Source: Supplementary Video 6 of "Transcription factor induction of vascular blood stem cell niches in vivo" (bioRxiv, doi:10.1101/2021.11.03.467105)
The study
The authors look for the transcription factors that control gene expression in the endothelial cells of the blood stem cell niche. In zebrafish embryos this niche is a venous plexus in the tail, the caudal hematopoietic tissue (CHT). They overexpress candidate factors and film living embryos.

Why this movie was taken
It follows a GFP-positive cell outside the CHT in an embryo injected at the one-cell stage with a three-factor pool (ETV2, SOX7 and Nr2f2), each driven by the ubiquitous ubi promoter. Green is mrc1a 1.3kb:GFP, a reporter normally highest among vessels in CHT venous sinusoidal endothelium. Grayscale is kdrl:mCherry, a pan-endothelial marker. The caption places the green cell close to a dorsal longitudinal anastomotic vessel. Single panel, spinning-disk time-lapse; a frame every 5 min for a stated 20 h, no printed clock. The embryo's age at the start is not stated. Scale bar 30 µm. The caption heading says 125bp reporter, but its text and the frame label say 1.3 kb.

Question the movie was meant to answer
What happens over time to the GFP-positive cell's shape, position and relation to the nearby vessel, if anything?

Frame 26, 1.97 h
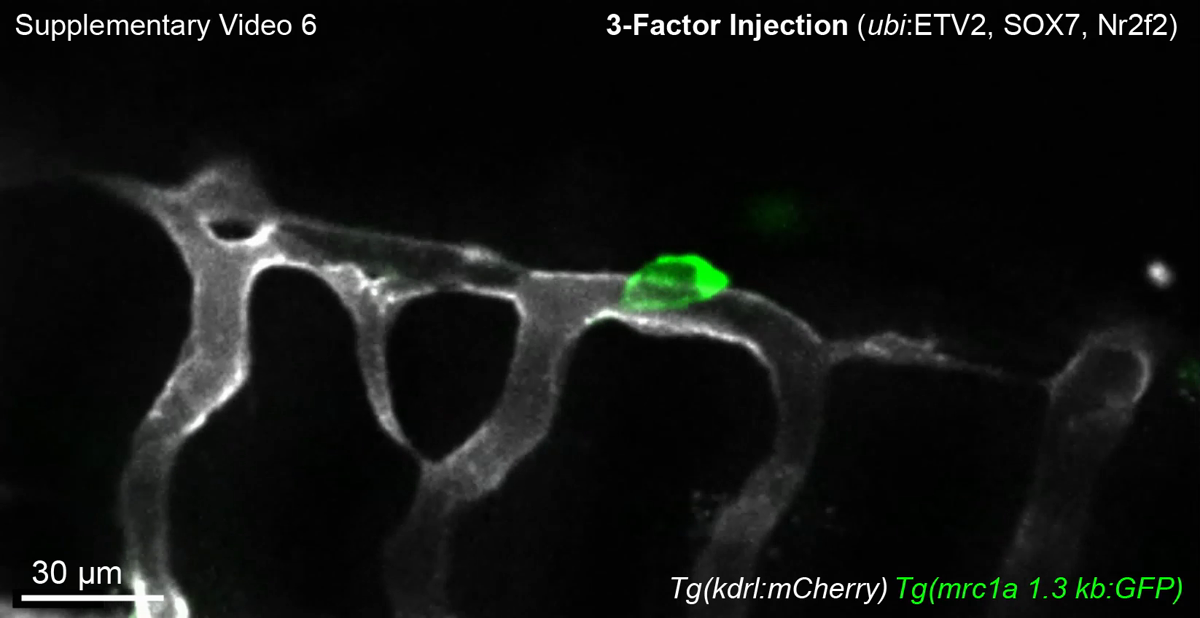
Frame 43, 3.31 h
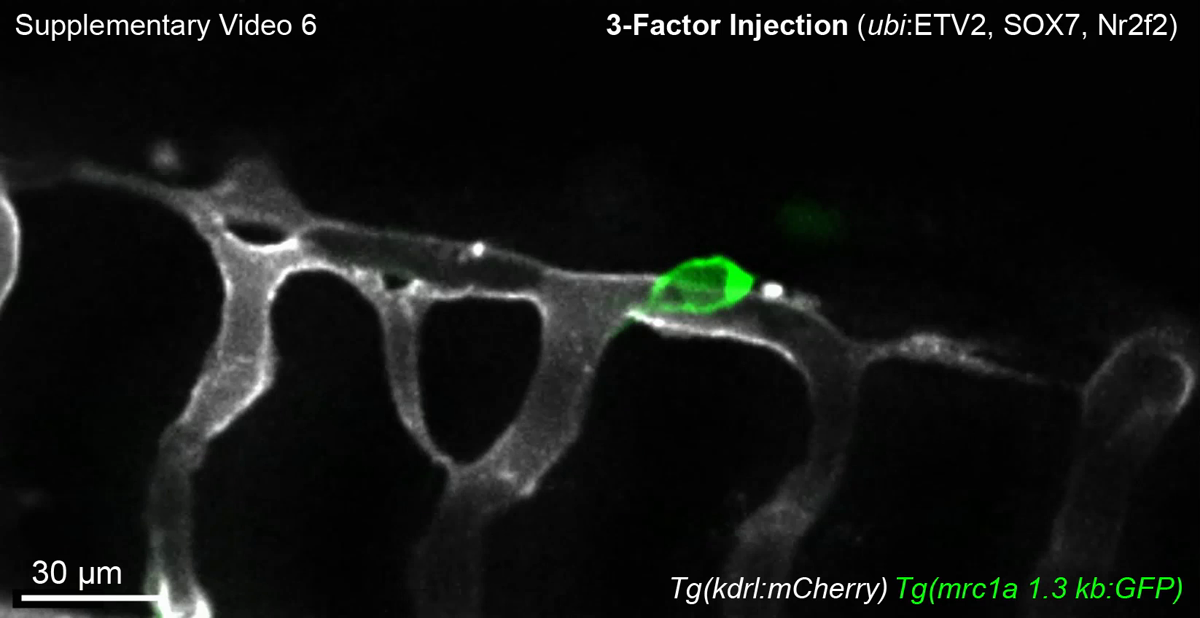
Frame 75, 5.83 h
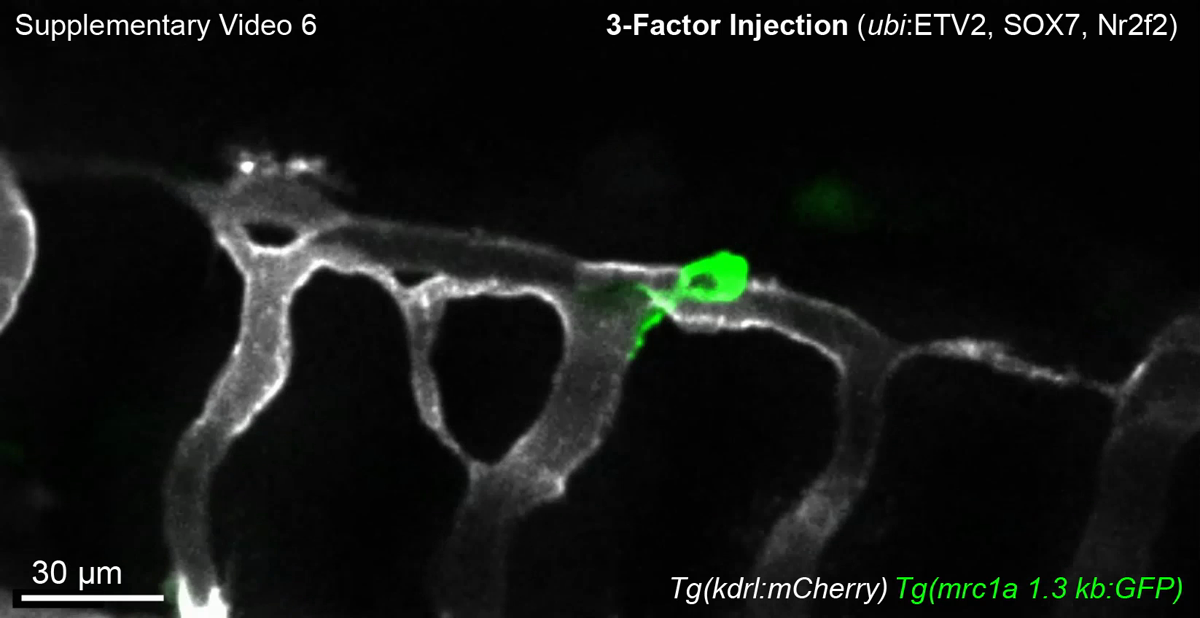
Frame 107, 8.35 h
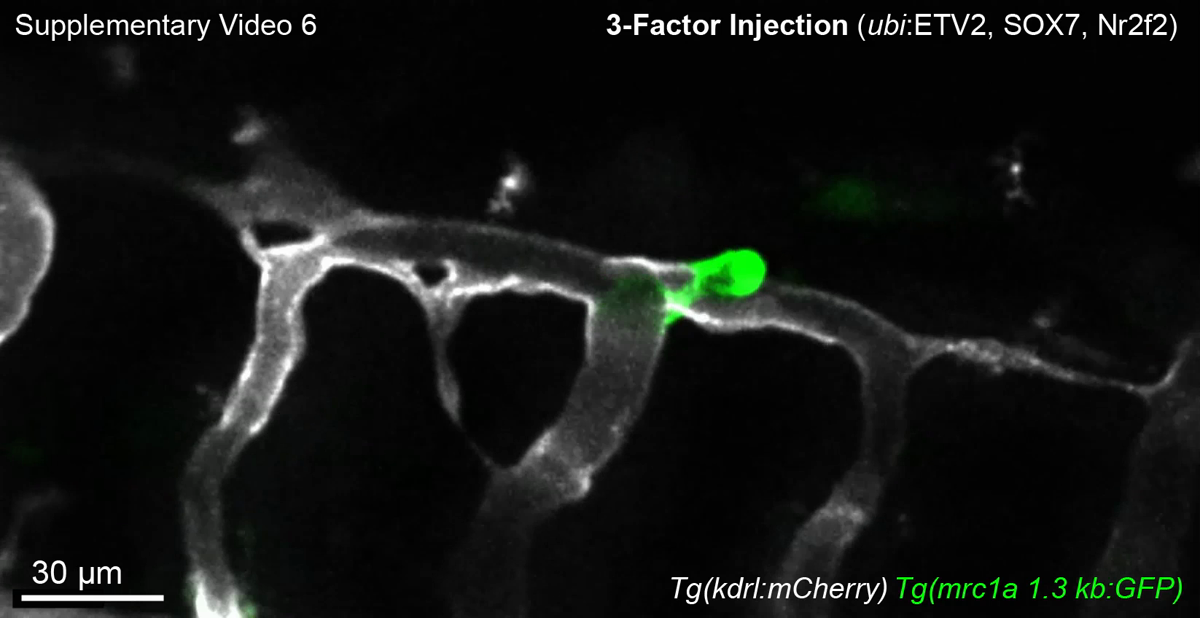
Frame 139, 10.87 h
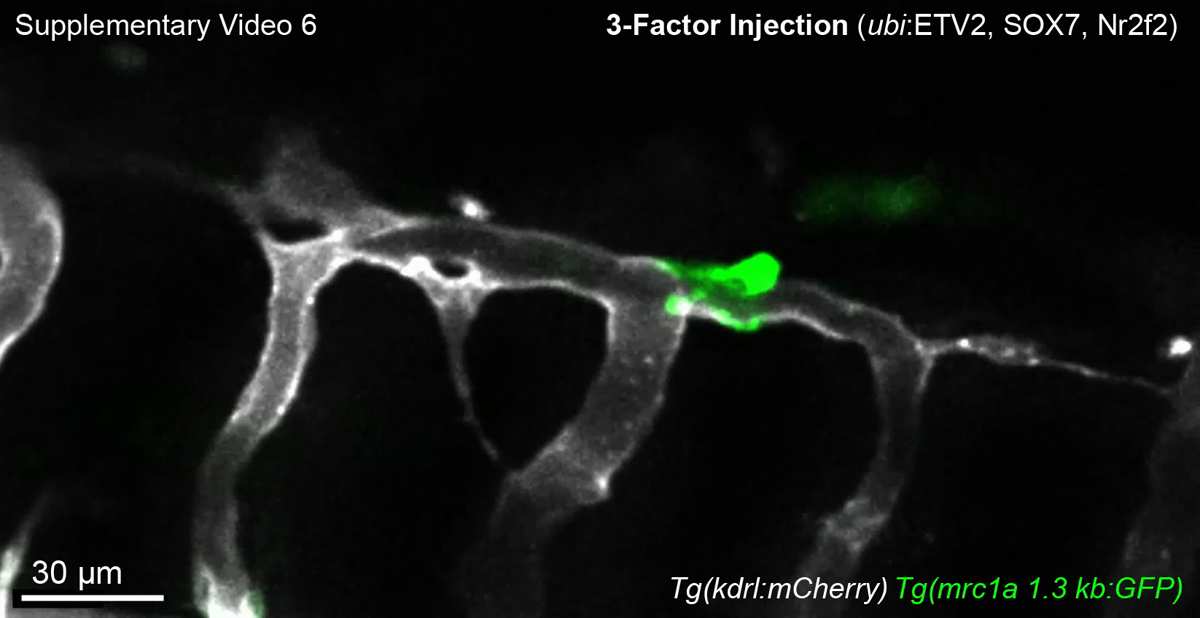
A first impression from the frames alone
Host wall marker dims under the cell's lamella and returns when the lamella withdraws. Frames: a faint GFP patch covers the vessel top from about 4.5 h, and host kdrl:mCherry dims there. It recovers by about 10.3 h as the patch condenses at the junction. Inference: the cell temporarily took a place in the wall and host endothelium then re-covered it. That would make insertion reversible and begin hours before the cell flattens. Known: kdrl:mCherry normally marks the whole endothelial wall. Local thinning of the wall, a focus change or display scaling could also dim it.

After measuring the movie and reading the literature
Vessel wall marker dims while ectopic cell spreads
In one zebrafish embryo, the wall marker at the top of one vessel faded to less than half while a reprogrammed cell spread a thin sheet there and returned as the sheet withdrew, but the fading often came before the visible sheet, so the film does not show that the cell took a place in the wall.

What is missing comes first. Whether the green cell entered the wall needs optical sections, a junction marker or dye, none available in this 2D composite. The timing test that could be run went against the simple story: across 11 columns of the patch, host mCherry fell halfway before GFP rose halfway in 11 of 11, and before any detectable GFP in 6 of 11. This is one event in one cell.

The green cell starts as a rounded body beside the dorsal longitudinal vessel (DLAV). From about 3.5 h it puts a foot at the corner with the intersegmental vessel (ISV), and a faint GFP sheet then spreads left over the ISV top, complete at about 6.1-6.4 h, later than the first reader's 4.5 h.

The observation holds. mCherry at the ISV top falls from about 70 to 26 over frames 42-78, stays low to about frame 108, and is about 50 by frame 132, while the lower part of the same vessel stays near 60. Pixels with more GFP have less mCherry in 10 of 10 periods. A kymograph shows the GFP front sweeping about 13 µm left and back, with the dark zone largely inside it. It is not colour mixing: bright GFP and bright mCherry coexist. Recovery at frame 133 is partial; the ratio to control reaches 0.9 only near frame 168.

The interpretation cannot be settled. Host vessels are a patchwork of bright and dim mCherry domains with sharp borders. The adjoining DLAV, without GFP, reads 20-29, the same as the dimmed patch. Beside that domain mCherry drops first; beside the green foot GFP comes first (5 of 11 columns). Recovery precedes GFP loss in 6 of 11 columns and follows it in 5, and a GFP-free dim strip lasts to about frame 164. Temporary occupation of the wall by the green cell (about 40%) and a sliding border between two host cells with the green sheet following (about 40%) fit about equally; wall thinning is also open. A sheet too thin to display could account for part of the lead. 'Inserted, then reversed' remains inference.

The paper says these cells become protrusive and integrate; the passages and figures opened do not mention host marker loss or a withdrawn lamella. Four other movies cannot test it. Nearest known: Etv2-converted muscle joining vessels (PMC3708712); junctional lamellipodia in the DLAV, on a scale of minutes (PMC6119192). What is left as new is one hours-long rise and fall of a sheet with matching loss and return of host marker: a lead for an experiment, not a result.

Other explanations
1. Ordinary host rearrangement (about 40%, equal to the leading reading): the border between a bright ISV cell and a dim DLAV cell slides over the vessel top and back; the GFP lamella follows it or lies over it. For: sharp cell-scale bright and dim domains in the host vessels; the dim DLAV domain reaches the patch at about frames 54-61; mCherry loss first on that side; dim band outlives GFP. Against: on the right GFP comes first, and over frames 93-129 the dim zone shrinks rightward with the GFP.
2. Thinning or stretching of an intact host wall under the lamella (about 13%): membrane mCherry would fall in the same way. Not testable here.
3. Focus or local tilt (about 6%): lower vessel stays steady while the patch drops 2.7-fold, and drift in x is smooth; a local tilt cannot be excluded.
4. Display or colour mixing (about 1%): rejected. Bright GFP coexists with bright mCherry at the junction (300-1223 pixels with both above 60), and red is 31 where GFP is 13 (frame 69) but 47 where GFP is 68 (frame 129).

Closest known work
PMC3708712 (Veldman 2013; passages read): Etv2 turns zebrafish fast muscle into kdrl+ cells that change shape, contact established endothelium and integrate into perfused vessels. Same: reprogrammed cell joins a vessel. Left as new: host-wall marker falling and returning with a first, withdrawn lamella, in one event.
PMC6119192 (Paatero 2018; passages read): DLAV endothelial cells move over one another by oscillating junction-based lamellipodia, median 6 min. Same: lamella at a DLAV junction. Differs: resident cells, minutes not hours, no host marker loss in the passages read.
PMC3795766 (pruning rearrangements; opening only): resident cells rearrange in a perfused branch; supports rival 1 in kind.
PMC8977097 and PMC8380458 (DLAV anastomosis; openings only): background.

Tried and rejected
Duplicate frames: none. Display mixing: rejected. Global bleaching: rejected, the control is steady. The first DLAV ROI landed on a bright wall (a check 'dlavR') and was replaced in a check. A check crashed. In a check the right-ISV ROI was unreliable (unstable mask width) and is not used; the left ISV has no such dip (about 95-137 over frames 5-165, then brighter), one negative control only. The right-wall detector in a check hit its limit and the axis fit in a check jumped, so ROI positions there are approximate; the a check columns do not depend on either.

